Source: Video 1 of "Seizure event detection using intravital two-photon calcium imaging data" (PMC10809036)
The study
The authors build an automated method to find the times at which the cell population and individual cells take part in seizure-related activity. They use two-photon calcium recordings with simultaneous EEG from awake, head-fixed adult VGAT-Cre mice given the convulsant pentylenetetrazol (PTZ, 40 to 50 mg/kg, injected).

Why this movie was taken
It shows the raw imaging of one representative recording after PTZ. Cells in the motor cortex, seen through a cranial window, express a genetically encoded calcium indicator delivered by AAV, brighter when calcium rises. The matching figure uses jYCaMP1s, targeted to pyramidal cells, in layer 2/3 about 150 µm below the pial surface; the file has no caption, so that the movie shows this indicator and depth is inferred. Single greyscale panel, 512 x 512 pixels; no EEG trace, clock or scale bar is visible in the two frames checked. Images were acquired at 30 Hz; the playback speed and any frame averaging are not stated. The mouse is awake, so movement of the tissue is possible.

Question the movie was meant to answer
How does calcium fluorescence change across the field over time after PTZ, in which places, and how fast?

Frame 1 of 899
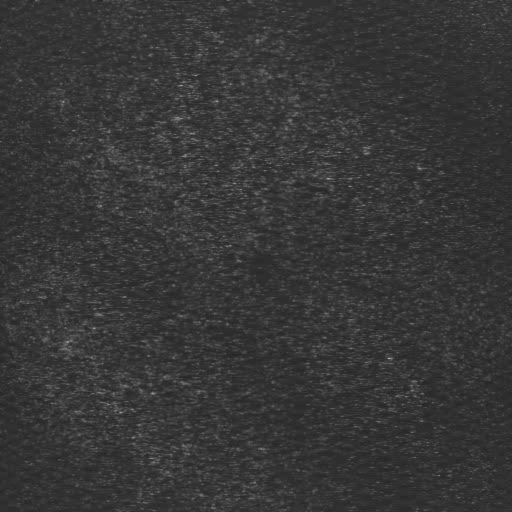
This is a sheet of awake mouse motor cortex, probably layer 2/3, where pyramidal cell bodies sit within a dense neuropil of dendrites, axons and synapses. When a pyramidal cell fires, voltage-gated channels admit calcium, which binds the indicator (probably jYCaMP1s) and brightens it; pumps and exchangers then clear the calcium over a fraction of a second to seconds. Local interneurons normally hold recurrent excitation in check by releasing GABA onto these cells, so that firing stays sparse and poorly synchronised. PTZ blocks GABA-A receptor chloride channels, and the experiment asks when and where that loss of inhibition lets excitation recruit individual cells and then the population.

At this moment the network shows no sign of mass recruitment: the indicator signal is low and grainy, close to the photon-noise limit, and no cell body stands out clearly from its surroundings. Slightly brighter, patchy neuropil probably reflects uneven AAV expression or background activity, while the small dark gap near the centre could be a blood vessel in cross-section or an unlabelled cell. A single frame cannot tell quiet cells from sparse spiking or from the tail of earlier firing, nor show how far PTZ has already acted; with no EEG visible, it is a dim starting point rather than a proven resting baseline.

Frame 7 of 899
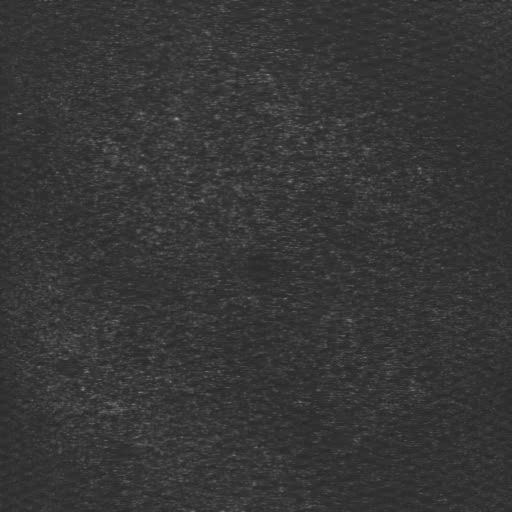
The pyramidal-cell network is settling rather than being recruited: indicator fluorescence fades slightly across the field from frame 1 to frame 7, and rises in no cell body. The fade is shallow and has no moving edge. It looks like the tail of a calcium rise that ended before the recording opened, possibly an earlier discharge under PTZ, though a detector or laser settling at the start of acquisition could look the same.

Most bright specks come and go as photon noise does, but a few hold their place in all the sampled frames. These are only a few pixels wide, far smaller than a cell body, so they are probably dendrites, boutons or spines with enough resting calcium or indicator to be seen. The broad patchwork of brighter and dimmer neuropil keeps its layout, which favours uneven expression or optical access over a passing wave. The small dark gap also stays put, as expected of a vessel or unlabelled cell body.

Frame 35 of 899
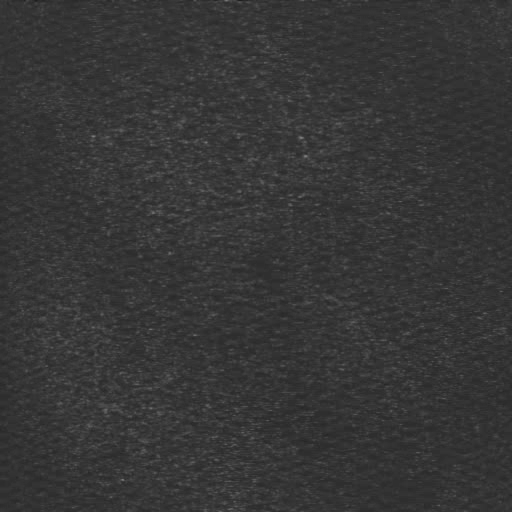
Individual fine processes now show calcium transients while the population stays quiet. From frame 17 two neighbouring points in the bright region above the central gap switch on and hold their places, joined by a third, some distance away, by frame 25; all three weaken towards frame 35. They are about 4 pixels wide, whereas cell bodies would be several times larger, so they are probably boutons or cross-sectioned dendrites. Their shared timing suggests branches of one neuron, or a few cells driven together. Ordinary waking activity could produce this as well as PTZ.

The neuropil as a whole does not rise, and no cell body fires visibly. A synchronous burst would leave a decaying signal across many frames, and none appears in this stretch, about 0.9 s if the movie runs unaveraged at 30 Hz. Remaining inhibition, with pumps and exchangers clearing calcium between spikes, is probably still keeping recurrent excitation from spreading. The dark gap stays in place.

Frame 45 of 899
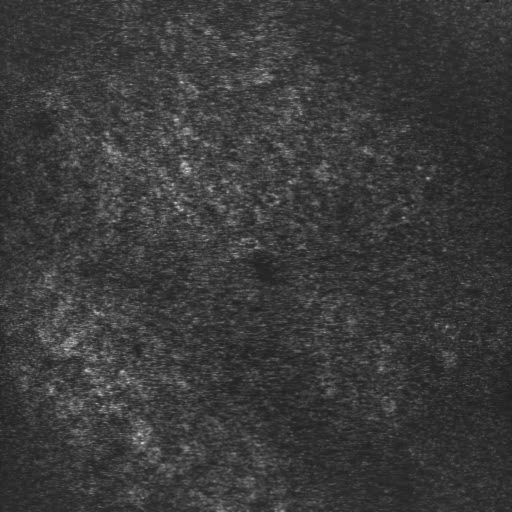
The pyramidal-cell network now fires its first visible mass discharge, probably an interictal-like burst as PTZ weakens GABA-A inhibition. Within two frames of the quiet state, calcium fluorescence jumps across almost the whole neuropil, with no resolvable wavefront, so synchronous recurrent or incoming excitation probably reached the whole field together. The dark gap barely moves, making a focus shift an unlikely cause.

The signal has two peaks. At frame 37 the neuropil is bright and cell bodies are no brighter than their surroundings, leaving small dark spots; at 39 it dips, and at 41 it rises again, now with many soma-sized patches lit. A presynaptic and dendritic volley that recruits somatic firing a few frames later would fit, as would two discharges in quick succession. By frame 45 most of the neuropil signal has fallen while somata persist, since thin processes gain and clear calcium quickly because of their high surface-to-volume ratio. This burst is therefore ending rather than growing into a sustained seizure. The signal loses half its height in about 3 frames (0.1 s at 30 Hz), quick for jYCaMP1s, so the movie may be averaged or accelerated.

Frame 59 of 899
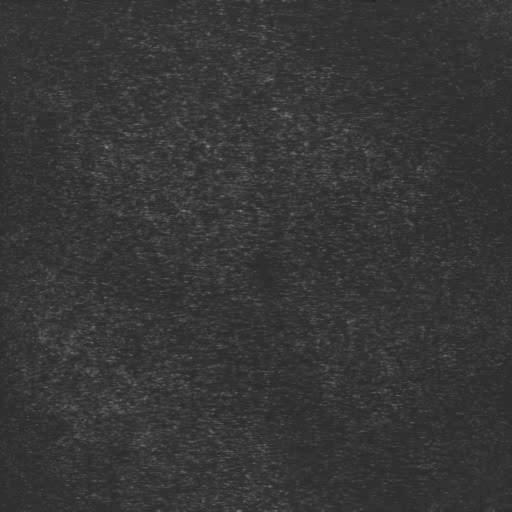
The pyramidal-cell network falls quiet after its discharge, and pumps and exchangers probably clear the remaining calcium with no sign of renewed firing. The indicator signal fades everywhere together, with no spreading front. It drops fastest over the first five to seven frames, then tails off to near the pre-burst level. The compact, soma-sized spots last longer than the neuropil, especially in the bright cluster to one side of the field. They dim in place and are mostly lost in noise by the end, as expected of cell bodies that clear calcium more slowly than thin processes.

In disinhibited cortex generally, calcium-activated potassium currents, transmitter depletion and GABA-B inhibition, which PTZ spares, help end such bursts; any of these may act here. The isolated event fits an interictal-like discharge rather than seizure onset, though EEG would be needed to confirm it. From its peak the neuropil signal halved in about 3 frames, or 0.1 s at 30 Hz. Even the fast indicator jGCaMP7f took about 0.28 s to halve in fly neurons (PMC10060165). A slow indicator should not be quicker, which supports the idea that playback is accelerated or frames were averaged.

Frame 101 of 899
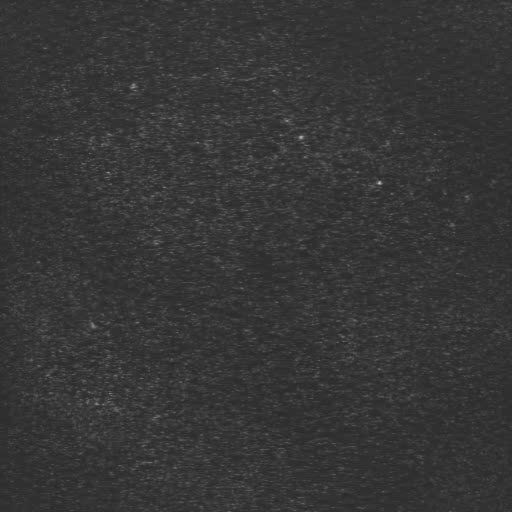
Fine processes become active on their own again while the population stays quiet. The neuropil stays near its pre-burst level, with no second mass discharge. Against it, small stationary points of calcium signal emerge from about frame 81 in the bright region around and above the central gap. They are a few pixels wide, so they are more likely boutons or dendrites cut in cross-section than cell bodies.

Their timing is partly shared and partly separate. One point is bright from 81 to about 89 and then fades; another rises at the same time but is still strong at 101; a third appears by 95 and persists. The group of three that lit together before the first burst also brightens again from about 95, with one member strongest at 101. That recurrence supports a common source for those three, such as one neuron's branches, alongside independent activity elsewhere.

PTZ is probably making some cells more excitable, but ordinary waking activity could look the same. Whatever its cause, this firing has not yet recruited the network.

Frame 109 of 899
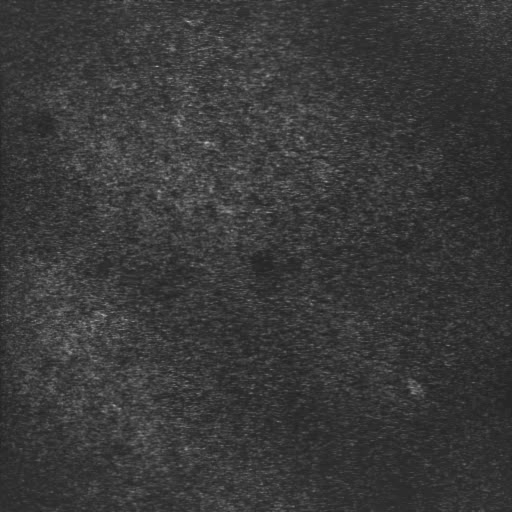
The cortical network fires a second mass discharge, probably another interictal-like burst. Calcium signal rises across nearly the whole neuropil from frame 101 to 103 and is higher at 105, with no front visible at this sampling. Most of the rise is gone by frame 109, though the neuropil remains above its quiet level. The two bursts start about 66 frames apart, or roughly 2 s at 30 Hz, so the network recovered enough to fire again. Falling potassium currents and transmitter recovery could permit this under weakened GABA-A inhibition.

The scattered active points of frame 101 did not visibly grow into this burst, so they need not have triggered it. As before, neuropil lights first and cell bodies are left dark against it at 103 to 105; they then become relatively brighter as the neuropil fades, which explains why small dark and bright structures swap by 109. One compact patch stands out from 107, probably a slower-clearing soma. The somata as a group light much more weakly than in the first burst, so fewer pyramidal cells at this depth probably fired, or each fired less.

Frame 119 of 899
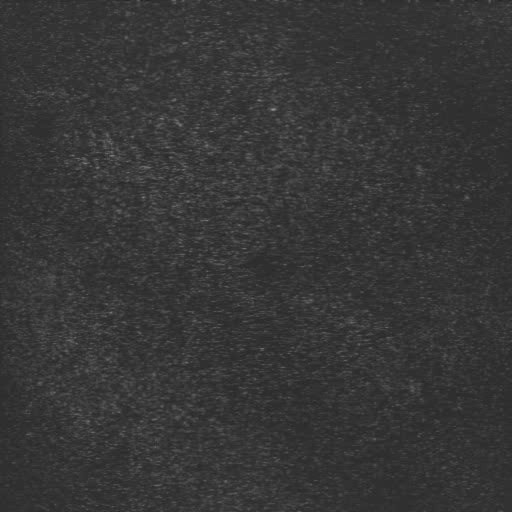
The pyramidal-cell network returns to quiet after its second discharge, with no sign that the burst is growing into sustained seizure activity. The neuropil's residual calcium signal fades across the field together, mostly by frame 116, then changes little through frame 119. Like the first burst, this one ends within roughly half a second at 30 Hz, which suggests that the same restraints still follow each discharge; calcium clearance and indicator unbinding probably set much of the visible tail.

The compact patch noted earlier outlasts its surroundings: it is clear at frame 111, dimmer at 112, lost at 116 and faintly visible in the same place at 119. That supports a fixed structure, probably a soma holding calcium longer than nearby thin processes. Its faint return could reflect noise, a brief depth shift or weak renewed firing. Other small spots, including one near it at frame 111, do not clearly persist, so no lasting single-cell activity is established.

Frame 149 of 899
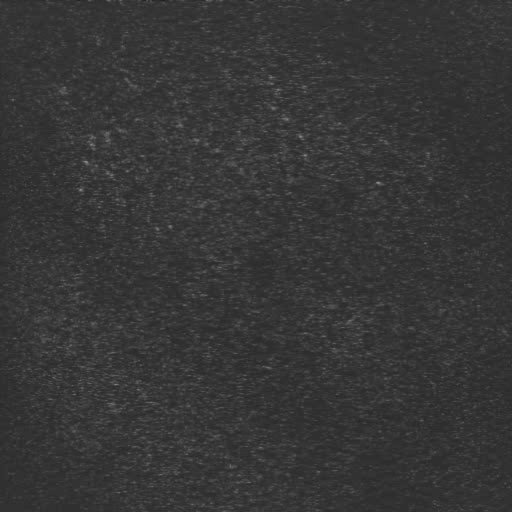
Individual fine processes become active again while the population stays quiet, much as they did between the two bursts. Neuropil calcium stays low, and no burst tail appears. The network is about 46 frames past its last burst, still short of the previous interval of about 66 frames.

The group of three points above the central gap lights up together again, from about frame 127 to 141, as it did before each of the two bursts. Its members sit up to a sixth of the field apart and stay quiet together in between. Repeated joint activation favours branches of one neuron or a small co-driven group over noise or movement. A second set of points in the same bright region rises from about 133 to 141, and others are active towards its outer edge. In the bright cluster, one point remains visible throughout and was present from the beginning, so it may be a process with high resting signal rather than newly active.

These points are far smaller than a soma, so dendrites or boutons are the likely sources. The activity recurs before bursts but also fades without immediately setting one off, so it is not shown to be the trigger.

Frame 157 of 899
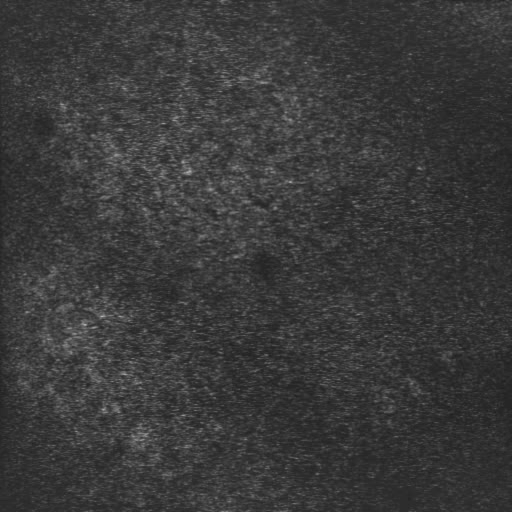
The network fires a third mass discharge, again probably interictal-like. Calcium signal rises across nearly the whole neuropil between frames 149 and 151, too fast at this sampling to resolve a front or starting point. It has fallen steeply by 155 and further by 157, though it is still above the quiet level, so clearance is incomplete. Onset comes about 48 frames after the second burst's, about 1.6 s at 30 Hz and shorter than the previous interval. Faster recovery from post-burst restraint or stronger PTZ action could explain that, but two intervals do not establish acceleration.

The neuropil again leads: at 151 cell bodies appear as small dark spots, and by 155 to 157 soma-sized patches emerge in both bright regions as the neuropil dims. This recruitment of somata is stronger than in the second burst but weaker than in the first. The swap from dark to bright structures therefore follows from slower filling and clearance of cell bodies, with no need for the tissue to move. The fine points seen before the burst are not recognisable against the bright neuropil, so they cannot be identified as the trigger.

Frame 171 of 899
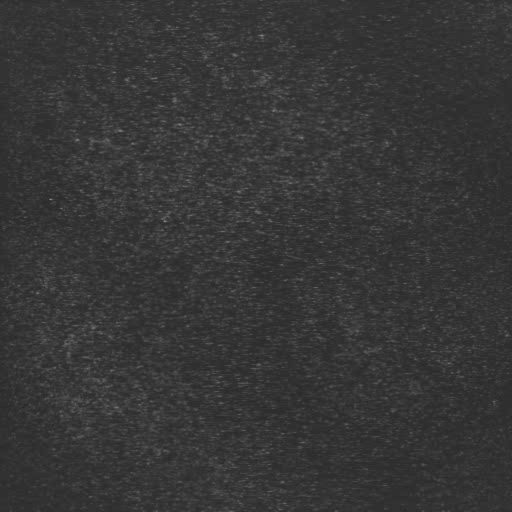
The pyramidal-cell network falls quiet after its third discharge, again without passing into sustained seizure activity. Residual neuropil calcium fades across the whole field with no moving edge, mostly by frame 164, and is near its quiet level by 169 to 171. The visible event has lasted roughly half a second at 30 Hz, much like the first two, so the shorter interval before it has not brought a noticeably longer discharge. Whatever ends each burst still works despite weakened GABA-A inhibition.

Somata in both bright regions dim in place behind the neuropil. One compact patch away from the bright cluster outlasts most: visible at 157, strongest at about 161 to 163, weaker by 167 and nearly lost at 171. It is the same patch that stood out after the second burst. A cell that peaks late after two successive discharges probably has its own delayed spiking or slow clearance, rather than being brought into focus by chance.

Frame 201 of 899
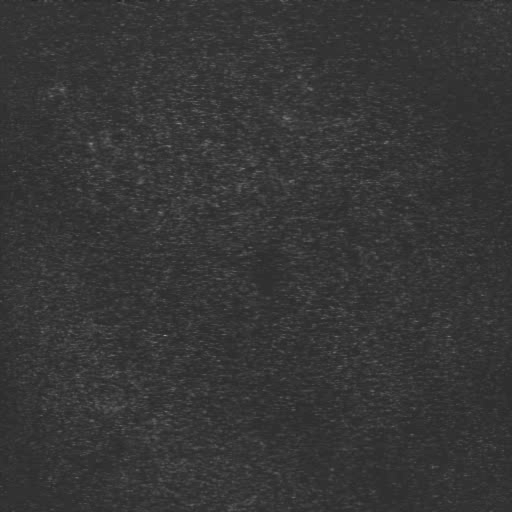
The pyramidal-cell network stays between discharges, with neuropil calcium low and no mass recruitment. By frame 201 the third burst's onset is about 51 frames past, about as long as the 48 frames that separated it from the second, so the shorter interval has not yet become a steady acceleration. Restraint after each burst probably varies in how fast it lifts, or the trigger is partly random.

Fine processes carry the only clear activity. One point at the outer edge of the other bright region, across from the cluster, jumps in brightness at about frame 175 and decays in place over the next 20 frames or so, a typical single calcium transient; weaker points lie beside it. The group of three above the central gap then lights together once more from about 189 and is fading by 201, as it did before each earlier burst. These points are a few pixels wide, so boutons or dendrites are likelier than somata. Their recurrence shows an excitable, repeatedly active element within a quiet population, but not that it starts the discharges.

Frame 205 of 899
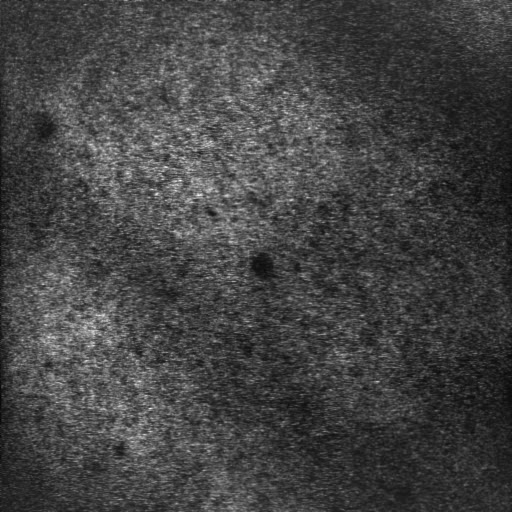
The cortical network fires a fourth mass discharge, again probably interictal-like. Neuropil calcium signal is already up across nearly the whole field by frame 203 and much higher at 204, with no clear further rise at 205. Both bright regions climb together, so excitation reached the field within a frame or two, or the front is too fast to see. Onset comes about 52 frames after the third burst's, close to the previous 48 and shorter than the first interval of about 66, so the rhythm is roughly steady rather than accelerating.

Small dark spots, probably cell bodies and small vessels, stand out by 204 and hold their places at 205 against the calcium-filled neuropil. The central gap sharpens and looks rounder because the neuropil around it has lit, not because the tissue has shifted noticeably. As in the earlier bursts, cell bodies have yet to brighten above their surroundings. The compact points seen before the burst are lost by 204, so they cannot be shown to have triggered it.

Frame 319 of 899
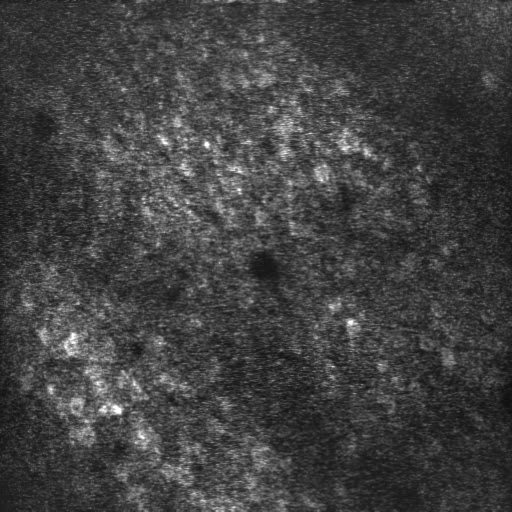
The network crosses from isolated bursts into a sustained, seizure-like state. After the fourth discharge the neuropil fades as before, but soma-sized patches stay lit, and before the signal can settle the field ignites again at frames 217 to 223. This second rise differs from the bursts. It shows first at 217 along the far edge of the field, beyond the central gap, then reaches both bright regions over about four frames, so recruitment takes longer and has a visible direction. Its source may lie outside the field.

Cell bodies now dominate. By frame 223 dozens of somata, some ring-shaped as expected of nucleus-excluded indicator, stand out in both bright regions and more sparsely elsewhere, far brighter relative to the neuropil than in any burst. Strong, repeated pyramidal firing as GABA-A inhibition fails would load somata in this way.

The signal stays near its peak to about 250, then declines slowly to 319, unevenly between cells, without returning to the quiet level. At nearly 100 frames (over 3 s at 30 Hz) it far outlasts the earlier bursts. Continued firing probably sustains it, though only EEG could confirm a seizure. Potassium currents, transmitter depletion or reduced calcium entry could cause the slow decline.

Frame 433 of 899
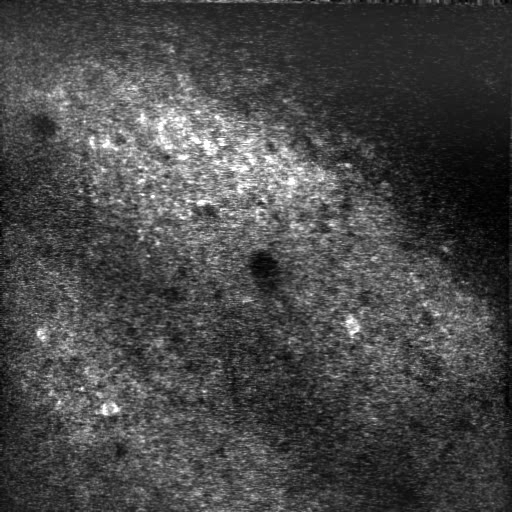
The seizure-like activity becomes jerky, ends abruptly, and is followed by a slow wave of very high calcium crossing the cortex. From about frame 335 the signal jumps up and down from one sampled frame to the next, together in both bright regions and beyond the gap. Separate synchronous discharges, as in the late clonic phase of a seizure, would do this. The signal then collapses across the field from 389 to 401, with somata still faintly lit.

At about frame 401 to 403 the corner of the bright cluster lights again. Somata flare first, then neuropil, and a straight slanting front advances at a nearly constant speed of about 0.7 soma diameters per frame. By 433 it has passed the central gap and most of the other bright region. The crest is two to three times brighter above the quiet level than the seizure was; neuropil behind it dims but stays raised. Some of the darkness ahead of it is detector baseline.

A spreading depolarisation after the seizure is the better fit: after PTZ seizures in awake rats it appears in every cortical region within 20 to 40 s of seizure onset (PMC13607438). If somata are 12 to 15 µm wide, 30 Hz playback gives about 15 to 19 mm/min, above the 3 to 9 mm/min cited there, but accelerated playback would close the gap. A slow ictal wavefront, below 1 mm/s (PMC8797236), cannot be excluded without a DC recording.

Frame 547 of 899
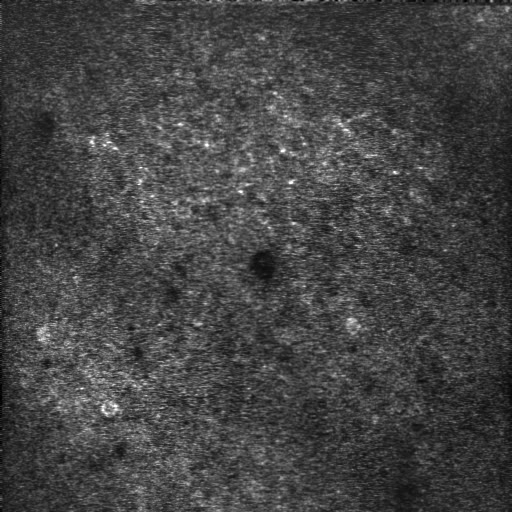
The wave leaves the field, and the cortex is left holding calcium rather than recovering. The front keeps its slope and speed and passes the far corner by about frame 454, so its whole crossing took some 54 frames (1.8 s at 30 Hz). Behind it the intense crest fades within tens of frames, but only to a plateau. At 547 the neuropil is still far above its quiet level, with the field average having lost only about a quarter of its excess, whereas each early burst cleared almost completely within 20 frames.

The plateau is also strikingly smooth. The frame-to-frame jumps of the late seizure vanish, so synchronous discharges have probably stopped. A bright travelling crest, then silence with raised calcium, is what spreading depolarisation would leave; in awake rats, brief PTZ seizures end with it and cortical activity is then depressed (PMC13607438). A brief ictal wavefront fits less well, because calcium should fall as firing stops. Without DC recording the identification stays probable.

Three ring-like somata persist, two in the cluster and one beyond the central gap, and fine points and dark soma-sized spots stand out against lit neuropil, which now carries most of the signal.

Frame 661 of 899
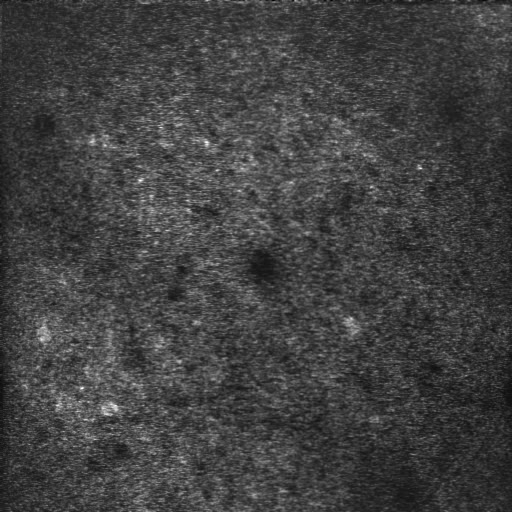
The cortex remains in the raised-calcium state left by the wave, with no discharge. Neuropil calcium signal drifts down only slightly, losing about a fifth of its excess over these 114 frames (3.8 s at 30 Hz), and is still well above the quiet level between the early bursts. Clearance is therefore far from over. The fall is smooth: an early-type burst would leave a tail of about 20 frames, and none appears. Sustained depolarisation or overloaded pumps and mitochondria could hold calcium up while firing is suppressed, although tonic asynchronous firing would also look smooth.

The three somata still stand out but dim slowly. At least two of them were already faintly detectable as stationary patches when the early quiet frames are considered together, so stronger expression or higher resting calcium probably contributes, in addition to loading during the seizure. The fine points of the other bright region fade gradually in place, and the small dark spots change little. The tissue pattern stays fixed, so these are changes in signal rather than in focus.

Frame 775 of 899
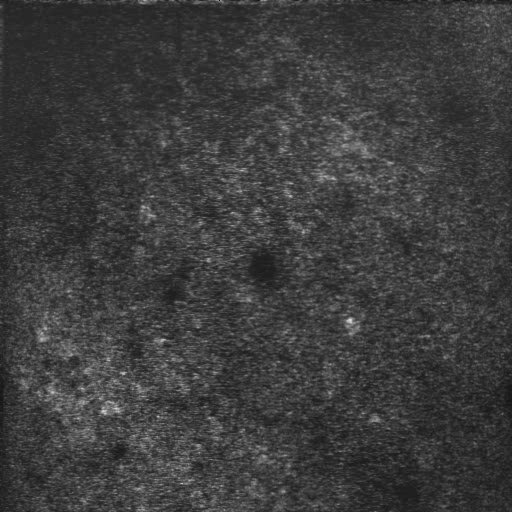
Recovery from the raised-calcium state now begins, and it begins in one place. Neuropil in the other bright region loses most of its remaining excess from about frame 700, and by 775 the part farthest from the gap is close to its quiet level. The cluster falls less, and the far edge of the field hardly changes. A single global cause, such as bleaching or a dimming laser, would not act in such patches. Cells there may restore their ion gradients and calcium pumping sooner, perhaps through better blood supply or a milder insult, though this movie reports neither. The order is not simply that of the earlier wave, which reached the cluster first.

No discharge or new wave appears, and the fall is smooth.

The three somata persist, and several others become easier to see where the surrounding neuropil has faded. The fine points and dark spots change gradually, without sudden swaps of the whole pattern, so a change in imaging depth is not needed to explain them. Somata therefore seem to give up calcium later than the thin processes around them, as they did after the early bursts.

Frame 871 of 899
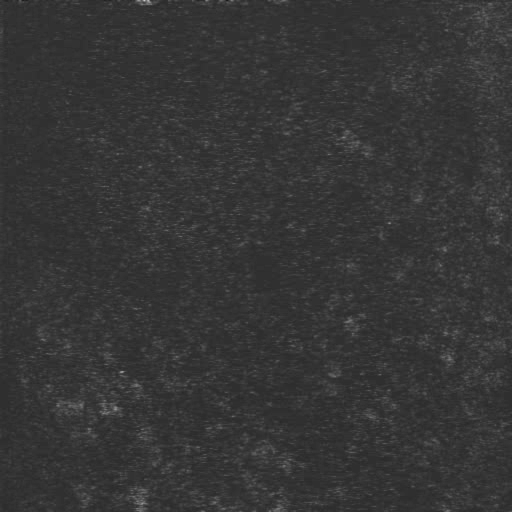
The neuropil now completes its return to the quiet level, in a patchy sweep across the field. The other bright region gets there first, by about frame 800, the cluster by roughly 840 and the far edge, beyond the central gap, only around 870. The final level is close to that between the early bursts, or slightly below it. Most of the dimming is therefore restored low calcium, and even the fading of the central gap is what quiet neuropil around it would give. The small undershoot could come from indicator bleaching, acidification after intense activity, or unusually silent cells.

As neuropil clears, somata are unmasked. From about 800 to 850 dozens appear in the cluster, near the gap and towards the far edge, many of them rings, in the same places where somata lit during the seizure. They are not newly firing: they dim in place, more slowly than the neuropil around them. Large cell bodies with little surface for their volume, and more calcium taken up earlier, would be expected to recover last. No discharge interrupts the process, so the network has regained low calcium without yet showing renewed bursts.

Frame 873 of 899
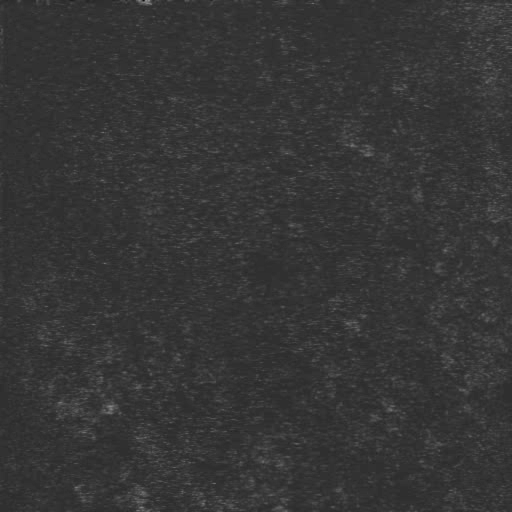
The cortical network stays quiet over these two frames (about 67 ms at 30 Hz). Neuropil fluorescence neither recovers nor jumps, although the earlier mass discharges filled the field within a frame or two. Compact patches, including two probable somata at the edge of the bright cluster and several fainter ones across the opposite side, keep their places with only noise-level changes in brightness. They are therefore fixed cells still holding some calcium above a neuropil that is already at its quiet level, and nothing here shows renewed firing. A bright speck at 871 that vanishes by 873 behaves like photon noise.

The central gap can just be made out at 873, as faintly as in the quiet network at the start, so the surrounding neuropil still emits its usual low signal.

